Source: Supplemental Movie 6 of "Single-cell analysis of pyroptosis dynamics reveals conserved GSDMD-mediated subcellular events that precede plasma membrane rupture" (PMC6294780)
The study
The authors trigger pyroptosis, a lytic form of regulated cell death driven by inflammatory caspases, in primary mouse bone marrow-derived macrophages through different inflammasomes, and follow single live cells by spinning disk confocal microscopy.

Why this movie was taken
It is part of the description of mitochondria. Macrophages carrying a functional NLRP1b allele (B6 Nlrp1b+) were preloaded with MitoTracker Red CMXRos (red, mitochondria; the authors describe it as insensitive to membrane potential) and imaged in medium containing Sytox Green (green, a dye used to mark loss of plasma membrane integrity). Upper row: mock-treated. Lower row: treated with Bacillus anthracis lethal toxin (LeTx), which activates the NLRP1b inflammasome. Left: transmitted light (DIC). Right: fluorescence; red is a single plane, green a maximum intensity projection. One frame every 3 min; printed clock (h:min) 00:00 to 01:48, zero being the start of imaging, which began at stimulation. Scale bar 10 µm.

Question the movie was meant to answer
What do the mitochondria look like over time in toxin-treated compared with mock-treated macrophages, and how does this relate in time to any Sytox Green signal?

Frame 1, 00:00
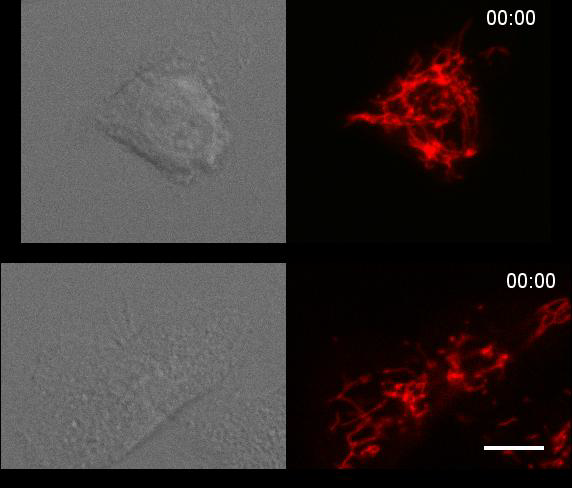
These bone marrow-derived macrophages carry NLRP1b, a cytosolic sensor of pathogen protease activity. From other work, the toxin's protective antigen delivers lethal factor from endosomes into the cytosol, where this protease cleaves NLRP1b near its N-terminus. Proteasomal removal of the cleaved N-terminal part frees a C-terminal fragment that activates caspase-1, which cuts gasdermin D into a fragment that forms plasma membrane pores. Healthy mitochondria continually fuse, divide and move along microtubules, so their shape is a readout of cell condition. The experiment asks whether that shape fails before, with or after the plasma membrane becomes permeable to Sytox Green, which fluoresces once it reaches nucleic acids.

At time zero both conditions look intact, with no Sytox signal. The mock-treated macrophage holds a branched, tubular network that surrounds the nucleus and runs into a tapering protrusion. The macrophage in toxin is spread thin, with low DIC relief, and its mitochondria form looser tubules mixed with short rods and dots; parts of neighbouring cells share the field. Those dots probably reflect tubules crossing the single optical plane or ordinary variation between cells, since toxin entry and NLRP1b processing should take longer. Each cell is therefore best compared with its own starting state.

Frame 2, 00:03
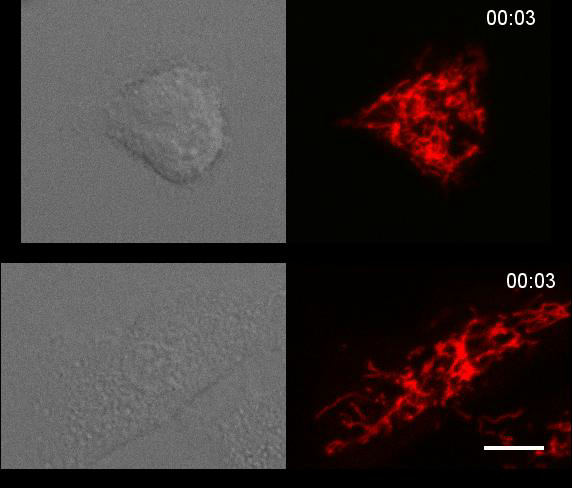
The macrophage in toxin still has a connected mitochondrial network three minutes in, so nothing here points to damage. Tubules now run almost unbroken through the cell body, bridging what had been separate clusters, with thinner tubules reaching toward the cell's ends. Fusion and transport along microtubules do remodel mitochondria within minutes, but joining a whole network this quickly is unlikely. More probably the single optical plane now cuts a different level: the mock-treated cell changes at the same time, its mitochondria now crossing the area that had been the nuclear hollow, and the DIC relief shifts in both cells. This supports the earlier guess that the dots were largely tubules passing through the plane, and makes this frame a better baseline for the toxin-treated cell.

Neither cell shows Sytox Green, so there is no sign of plasma membrane permeabilization. That fits a pathway probably still at the stage of toxin uptake, before NLRP1b is activated.

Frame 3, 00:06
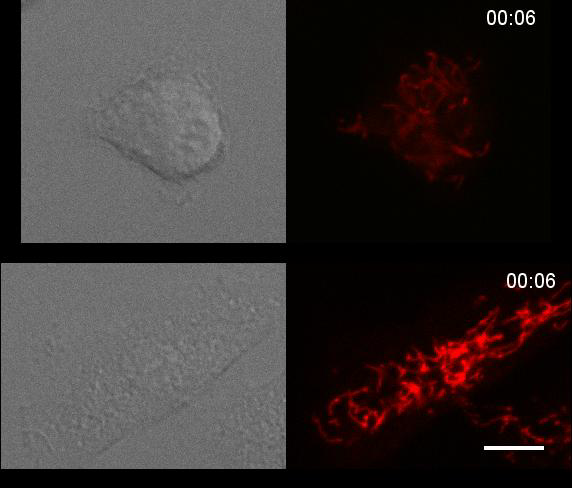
The mock-treated macrophage probably has not lost mitochondria, even though its MitoTracker signal drops sharply and only sparse tubules remain. Those tubules are still thin, curved and resolved, without the swelling or rounding expected of damaged mitochondria. Bleaching would be unlikely to spare the toxin-treated cell so completely, and the authors describe this dye as insensitive to membrane potential. A single optical plane now catching the edge of the network, with the rest as haze, explains it better. The DIC relief also changes, and thin, ruffled margins now show around the cell body, as expected of a living, motile macrophage. Brightness alone is therefore a poor measure of mitochondrial health here; shape is safer.

The macrophage in toxin keeps long, branched mitochondria. At one end, tubules now curve into loops where they had run straighter, probably through ordinary transport and bending along microtubules plus some focal shift. Neither cell shows Sytox Green, so there is still no evidence of plasma membrane permeabilization or a toxin effect.

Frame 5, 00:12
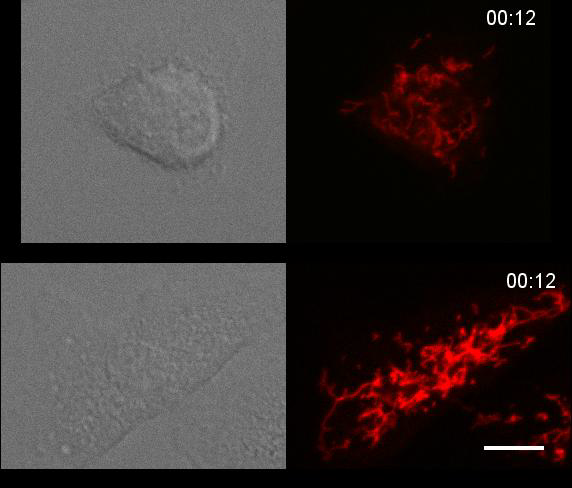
The macrophage in toxin is still rearranging a largely connected mitochondrial network rather than losing it. Its tubules, looped at one end six minutes ago, now form a dense branched mass through the cell body, with a long thin tubule sweeping along one end and a loop at the other. Microtubule-based transport, bending and some fusion or division could all contribute, along with small focal shifts. A few short pieces and dots lie beside the main network, and the neighbouring cell's mitochondria look more clumped. These could be early fission, but tubules leaving the single plane could look the same, so only persistent, spreading fragmentation would point to a toxin effect.

The mock-treated macrophage also reshapes its network, with curved tubules again outlining a probable nuclear hollow. Its MitoTracker signal has partly recovered, which supports focus over bleaching or mitochondrial loss as the cause of the earlier dimming. Without Sytox Green in either cell, and with the toxin-treated cell still flat and spread, nothing yet indicates pyroptosis.

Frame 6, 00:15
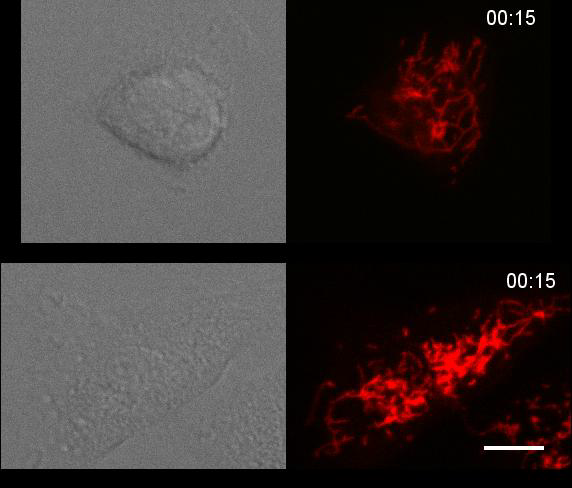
The macrophage in toxin still keeps its mitochondria tubular, and the possible early fission of the last frame has not spread: the few dots beside its network have not multiplied. Its mitochondria now lie in two dense groups with a gap and fainter tubules between them, while the loop at one end has given way to thin strands meeting at a brighter spot. The gap probably marks part of the nuclear region coming back into the single plane, much like the separate clusters at the start, with transport along microtubules adding to the change. The neighbouring cell shows more short pieces, which is worth following but could also be a focal effect.

The mock-treated macrophage changes just as much in these three minutes, with its tubules now in open meshes and straight strands reaching the margin. Reshaping on this scale therefore needs no toxin. Both cells still exclude Sytox Green, and the toxin-treated cell remains flat and spread.

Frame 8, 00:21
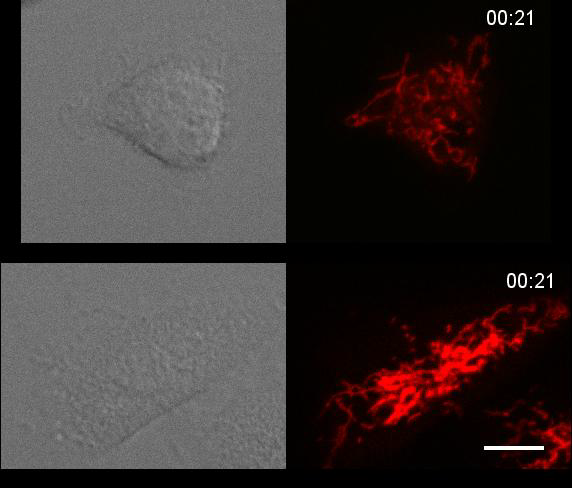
The macrophage in toxin still maintains a tubular mitochondrial network 21 minutes after stimulation. The gap between its two dense groups closed within three minutes and stays closed, with tubules now running mostly along the cell's long axis and branching finely at both ends. That alignment probably follows its microtubule tracks, although a shift of the single plane away from the nucleus could close the gap just as well. In the neighbouring cell, longer, branched tubules are again visible where short pieces lay, which weakens the suggestion of early fission there.

The mock-treated macrophage now has tubules reaching the tip of its tapering protrusion, next to a thin ruffled margin, probably through transport along microtubules, a focal change, or both. Short curls and dots fill its cell body, so a dotted look alone does not indicate toxin damage. Neither cell shows Sytox Green, and the toxin-treated cell remains flat, so any upstream NLRP1b signalling has not yet produced visible mitochondrial or membrane failure.

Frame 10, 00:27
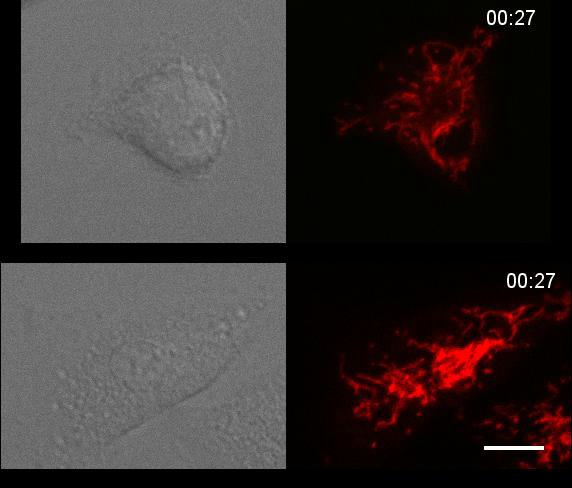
The macrophage in toxin is gathering much of its in-focus mitochondrial network into a compact bundle mid-cell, while a looser, more broken-looking cluster lies toward one end. At 24 minutes long tubules still ran through the whole body. By 27 minutes a narrow gap has returned between the groups, and branched tubules still extend beyond the bundle. Transport along microtubules probably contributes, but DIC now shows an oval outline, probably the nucleus, and sharper round granules, so the focal level has likely shifted too. The granules may be vesicles that were there all along.

The neighbouring cell again shows short rods and dots. Its appearance has swung back and forth, so this is not yet progressive fission.

The mock-treated macrophage also reorganizes, its mitochondria now curving around a clear hollow. This lies where DIC has already shown a round outline with internal spots, so it is most likely the nucleus. With no Sytox Green in either cell and the toxin-treated cell still flat, a toxin effect on mitochondria or plasma membrane remains unproven.

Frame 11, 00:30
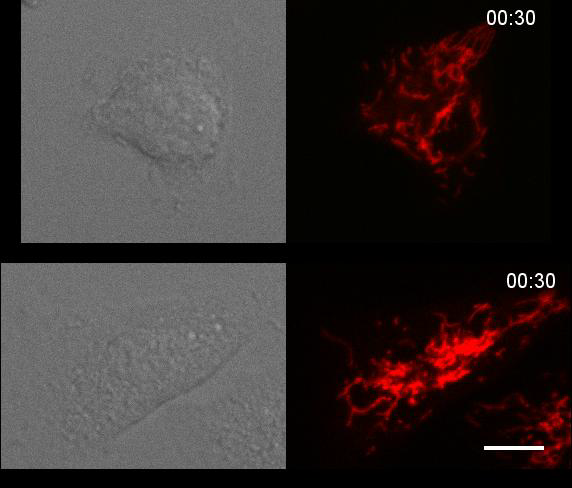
The macrophage in toxin still holds a tubular network at 30 minutes, and the compact mid-cell bundle is opening up rather than collapsing further. It now resolves into a few dense strands along the cell's long axis with fine branches, and the looser cluster, broken-looking three minutes ago, now connects to curved tubules forming an open loop. The neighbouring cell again shows some longer tubules. Such reversals argue against progressive fission; transport along microtubules and a changed optical level, suggested by the less distinct granules and nuclear outline in DIC, probably account for them.

The mock-treated macrophage sends fine, nearly parallel tubules into one corner, probably along microtubules, while short rods appear near its margins. Its clear hollow persists in roughly the same place, so it is probably a real organelle-free region.

Neither cell shows Sytox Green, so there is still no sign of permeabilization.

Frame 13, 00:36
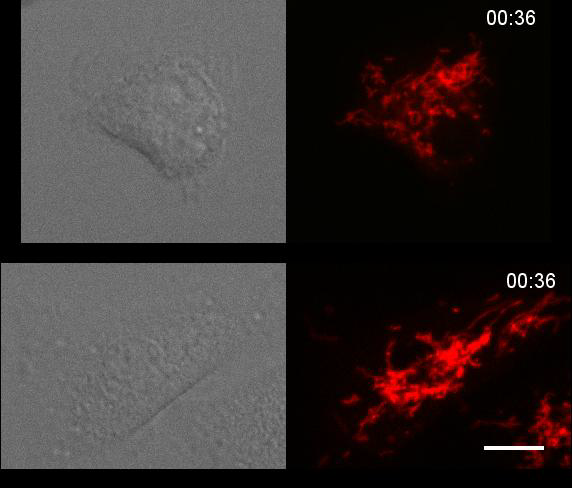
The macrophage in toxin is still moving an intact, tubular mitochondrial network around at 36 minutes. Its open end loop has gone within three minutes, and dense strands now frame a clear oval area mid-cell, with one thin tubule curving along its edge. That area lines up with the oval outline in DIC, which supports reading it as the nucleus, with mitochondria packed beside it. Toward one end, long, fine, nearly parallel tubules now run along the cell's axis, probably on microtubules, although the single plane may simply have reached them. A few separate pieces lie at the periphery, but they are no more numerous than before.

The mock-treated macrophage briefly spreads a thin ruffle beside its tapering side at 33 minutes, then its mitochondria reach into that tip as short curls. Its network looks at least as broken up as the toxin-treated one, so these shapes still do not separate the conditions. Neither cell admits Sytox Green.

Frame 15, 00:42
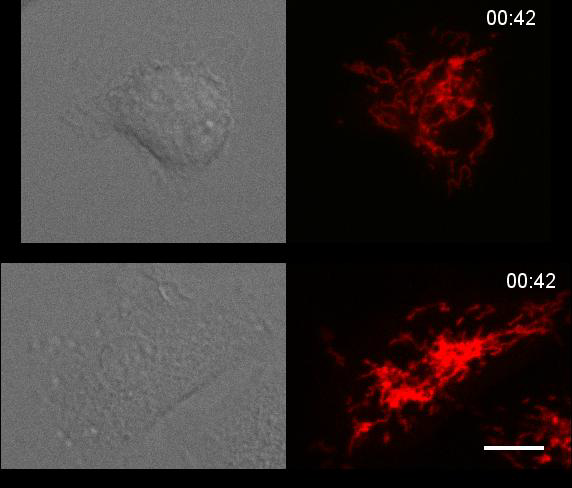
The macrophage in toxin still behaves like a living, motile cell at 42 minutes. A folded ruffle has appeared along one long side, and granular cytoplasm now reaches toward it. Actin-driven spreading would explain this better than pyroptotic swelling, since the cell stays flat with no ballooning, although the fold could belong to a neighbour. An arc of short, curved mitochondria now lies on that side beyond the nucleus, either carried into the spreading margin or brought into the single plane.

Its main network forms two dense groups beside the oval nucleus, which stays visible in DIC. Fine tubules bristle from both groups, and long ones converge toward one end, so the density reflects crowding of tubules rather than rounding. The neighbour's mitochondria look sparser and shorter, a change that has reversed before.

The mock-treated macrophage now wraps tubules almost completely around its persistent hollow, with thin curls at its margins. Neither cell admits Sytox Green, so mitochondrial and plasma membrane failure both remain unseen.

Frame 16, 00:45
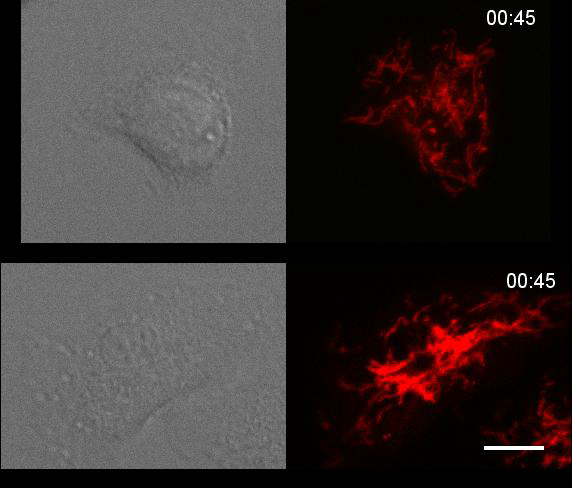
The macrophage in toxin keeps its mitochondria tubular and joined at 45 minutes. Strands now bridge its two dense groups around a small clear gap, and smooth, tapering tubules fan out from both. The short pieces beyond the nucleus now appear as longer, thin tubules, so they were probably segments of tubules weaving through the single plane rather than products of fission. The neighbour's mitochondria also look more elongated again. The folded ruffle has disappeared within three minutes, as expected of a transient actin-driven protrusion, and the cell remains flat without ballooning.

The mock-treated macrophage no longer shows a complete mitochondrial ring: long tubules line one side, and others cut into the former hollow. The plane has probably moved above or below the nucleus, as DIC now shows surface ridges and fine spikes at the margin, probably actin-based folds and filopodia or retraction fibres. Both cells still exclude Sytox Green, so LeTx has produced no visible mitochondrial or membrane failure.

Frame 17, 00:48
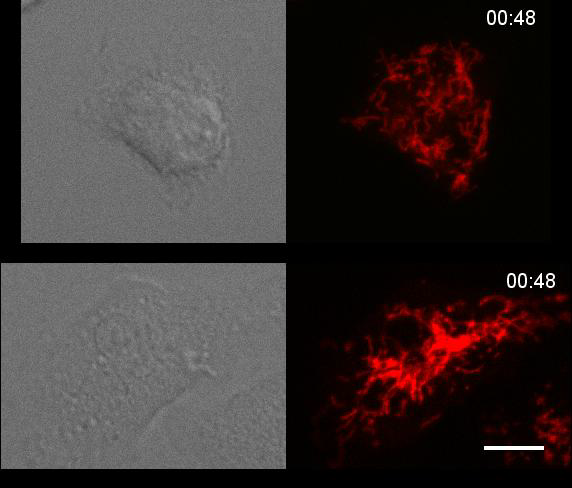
The macrophage in toxin still keeps a largely tubular mitochondrial network at 48 minutes, but its far end now looks more broken up. The long strands that ran there three minutes ago appear as short segments, dots and one hooked tubule. The neighbour's mitochondria also look shorter and blurrier. Both could be early fission, but this appearance has reversed before, and the mock-treated cell also shows many short curls, so a focal shift remains at least as likely.

Tubules now arc around a round hollow that matches the nuclear outline in DIC, and the densest mitochondria sit just beside it, probably near the microtubule-organizing centre. Below them, tubules spread like fingers toward the cell's other end.

A small, sharp fold has formed on the straight long margin facing the neighbour, opposite the margin that ruffled at 42 minutes, where a thin arc is now visible. Protrusive activity on both sides suggests the actin cortex is still active. The cell stays flat without ballooning, and neither cell admits Sytox Green.

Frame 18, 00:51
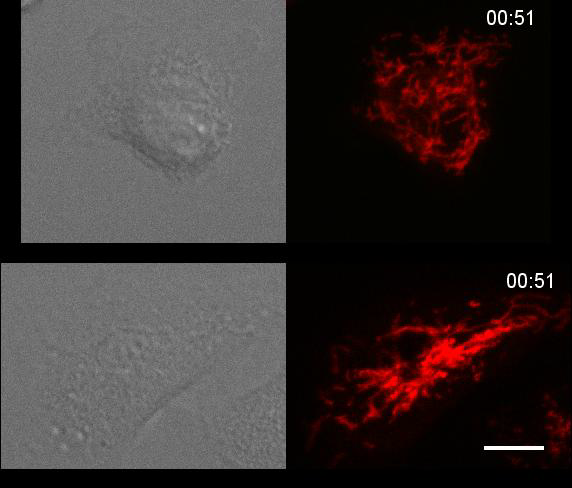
The macrophage in toxin still holds a tubular mitochondrial network at 51 minutes, and the broken look at its far end has reversed. Where short segments and dots lay three minutes ago, long, nearly parallel strands now run from the dense mass beside the nucleus and end in fine, curving tubules. Fusion and transport along microtubules could contribute, but so much continuity appearing this fast more likely means the single plane now follows tubules it previously cut across; DIC also shows a less distinct nuclear outline. This weakens the suggestion of early fission. The finger-like tubules toward the other end persist, and the sharp fold at the margin has flattened into a smooth edge, with no ballooning.

The mock-treated macrophage no longer shows mitochondria in its tapering tip, while tubules reach an opposite corner and a clear hollow returns, so remodelling or focal change of similar size occurs without toxin. Neither cell admits Sytox Green.

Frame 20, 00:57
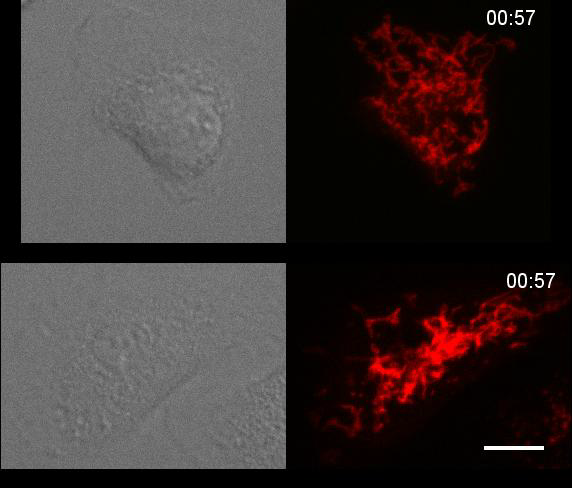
The macrophage in toxin is changing the layout of its mitochondria from straight, axis-aligned strands to kinked, looped ones, though the network still looks largely joined. At 54 minutes long tubules still ran toward both ends. Three minutes later one end is a mesh of small loops, the fingers at the other are shorter and knobbly, and the tubule arching past the nucleus appears as angular pieces. Lost tension along microtubules or early fission could produce this, but the nuclear outline is clearer again in DIC, so a focal shift may contribute. The neighbour's mitochondria stay faint and dotted. Only persistence would make this a toxin effect.

The mock-treated macrophage also forms curls and open meshes while its mitochondria return to the tapering tip, following thin marginal ruffles at 54 minutes, so kinks alone do not separate the conditions. The toxin-treated cell remains flat without ballooning, and neither cell admits Sytox Green: any mitochondrial change here comes without detectable permeabilization.

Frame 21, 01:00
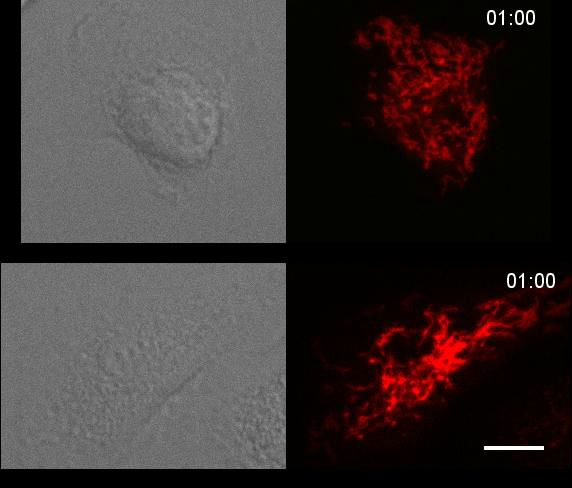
The macrophage in toxin has largely undone the kinked, looped layout of three minutes ago, so that change did not persist as a toxin effect should. The mesh of small loops at its far end now appears as strands running along the cell's axis, and the angular pieces past the nucleus form a smoother arc. The dense mass beside the nucleus looks star-like, with tubules radiating from it, as expected if microtubules still organize the network from a nearby centre. Toward the other end the mitochondria remain knobbly, with short pieces, so local fission there stays possible. The neighbour's MitoTracker signal has fallen steadily to about a third since 45 minutes, while its granular cytoplasm looks bolder in DIC. The main cell stays sharp in the same plane, so the neighbour may have thickened and carried its mitochondria out of it, or may be losing dye; the movie cannot separate these.

The mock-treated macrophage pulls in its tapering tip and becomes more compact, with many short rods and dots, at least as broken-looking as the toxin-treated cell. The toxin-treated cell stays flat with a sharp, straight margin, and neither cell admits Sytox Green: after one hour, membrane integrity appears preserved.

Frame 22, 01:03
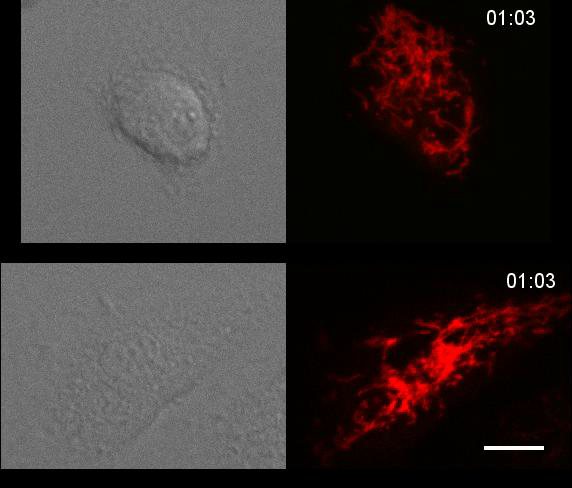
The macrophage in toxin still maintains a joined, tubular network at 63 minutes, and the end that looked knobbly three minutes ago argues less for local fission: its short pieces now appear as a dense cluster with thin, looping tubules and a strand running out along the cell's axis. At the far end, fine strands fan out further from the dense mass beside the nucleus, probably along microtubules. The mass itself looks more compact, but tubules still emerge from it, so crowding explains it better than swelling or collapse. The arc past the nucleus again looks angular, another reversal. The neighbour's granules have blurred in DIC, so a focal shift probably contributes. A small fold has risen on the margin beside the nucleus, so the cell probably still drives actin-based protrusion.

The mock-treated macrophage trades its short rods for a connected mesh, with tubules curving around a hollow where DIC shows a round, spotted outline, probably its nucleus, so reconnection of this kind also occurs without toxin. The toxin-treated cell stays flat, and neither cell admits Sytox Green.

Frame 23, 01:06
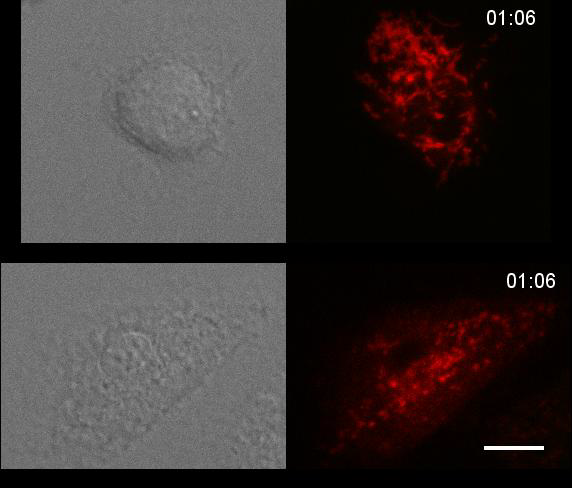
The macrophage in toxin has abruptly lost its mitochondrial network, the first change that clearly exceeds the earlier reversible remodelling. Within three minutes its tubules give way to round dots at the periphery and a crowded band of short pieces still gathered beside the nucleus. MitoTracker on the mitochondria falls by about 40%, while the signal between them rises as a diffuse haze, so the cell's total drops only by about a fifth. Defocus could blur tubules, but would not readily produce distinct dots and cell-wide haze while the nuclear hollow stays in place. The mitochondria are probably fragmenting and rounding, with some dye escaping into the cytosol. DIC agrees: the nuclear outline sharpens and the cytoplasm turns coarsely granular, with no comparable change in the mock-treated cell, though without ballooning.

Caspase-1 has probably become active by now. Early gasdermin D pores could admit calcium and disturb ions enough to break up mitochondria, or gasdermin D could act on mitochondria directly; neither is shown here. With no Sytox Green visible, mitochondrial failure precedes detectable dye entry, which does not exclude small ion fluxes.

The mock-treated macrophage shows more short pieces but keeps curved tubules and little cytosolic haze.

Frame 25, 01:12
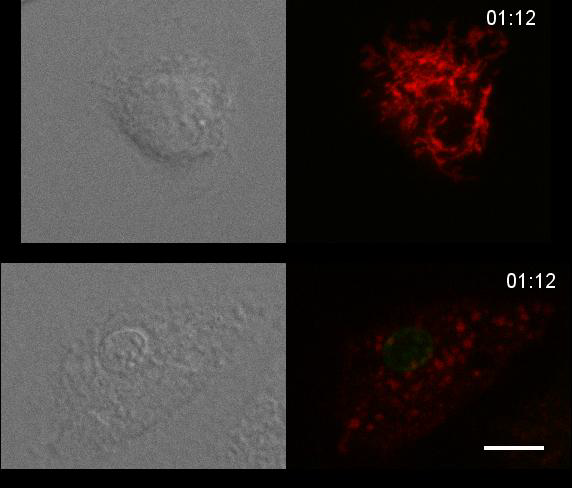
The toxin-treated macrophage has lost its plasma membrane barrier: Sytox Green appears faintly in its nucleus at 69 minutes and brightens by 72. Because Sytox is a projection through the cell, its late arrival is not readily a focal effect, so mitochondrial breakup preceded detectable dye entry by about one frame. Gasdermin D pores, known to pass small nucleic acid dyes (PMC5682879), probably admit it. The gradual rise suits entry through pores, though slow DNA binding could contribute, and the brighter nuclear edge probably reflects peripheral chromatin.

Its mitochondria are now separate, rounded bodies, wider than before and probably swollen, which completes the fragmentation. They and the cytoplasmic granules now hold their places from frame to frame, as do the neighbour's granules, so intracellular motion has stopped in both toxin-treated cells at about the same time. The neighbour's nucleus is out of view, so its Sytox state is unknown. Total MitoTracker signal falls by more than half from 66 to 72 minutes, perhaps because released dye leaks out. In DIC the nucleus gains a sharp rim and rounds up, from an oval about 10 µm long to about 8.5 µm, while the cell stays flat without ballooning.

The mock-treated macrophage keeps moving, regains a connected network curving around its hollow and excludes Sytox, so imaging alone does not explain this failure.

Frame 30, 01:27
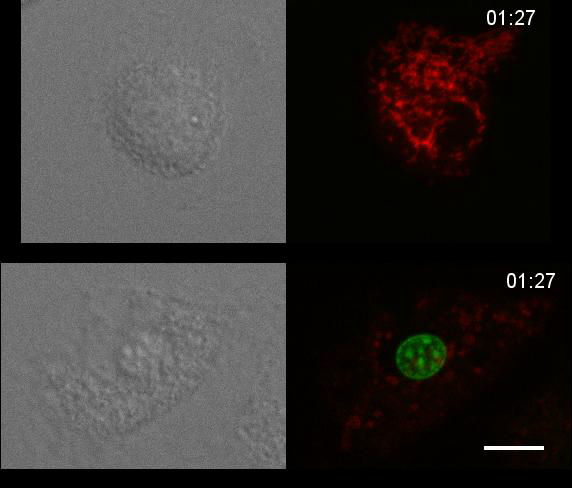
The toxin-treated macrophage does not recover its membrane barrier, and by 87 minutes it has begun to swell on one side. Organelle-rich cytoplasm draws away from the margin beside the nucleus, leaving a granule-poor zone bounded by a smooth, convex arc, first hinted at 78 minutes and clear by 84. The arc moves outward by about 1.7 µm in that time. This is probably plasma membrane lifting as a low balloon as water enters, although DIC does not label membrane and a few mitochondria remain in the zone. Pyroptotic macrophages are known to swell after dye entry (PMC5682879). The nucleus shifts about 2.5 µm toward mid-cell and its sharp rim disappears, so it probably changes height or the focus moves with it.

Sytox Green keeps building up in the nucleus, slowly until about 78 minutes and faster from 81, which suits continued entry through pores plus gradual DNA binding. Bright spots join the nuclear rim; they are probably chromocentres, the AT-rich heterochromatin clusters of mouse nuclei, in a nucleus of nearly unchanged size. The mitochondria stay round and separate and grow dimmer, with no network returning.

The mock-treated macrophage keeps remodelling tubules around its hollow and excludes Sytox, which argues against bleaching as the main cause of the dimming.

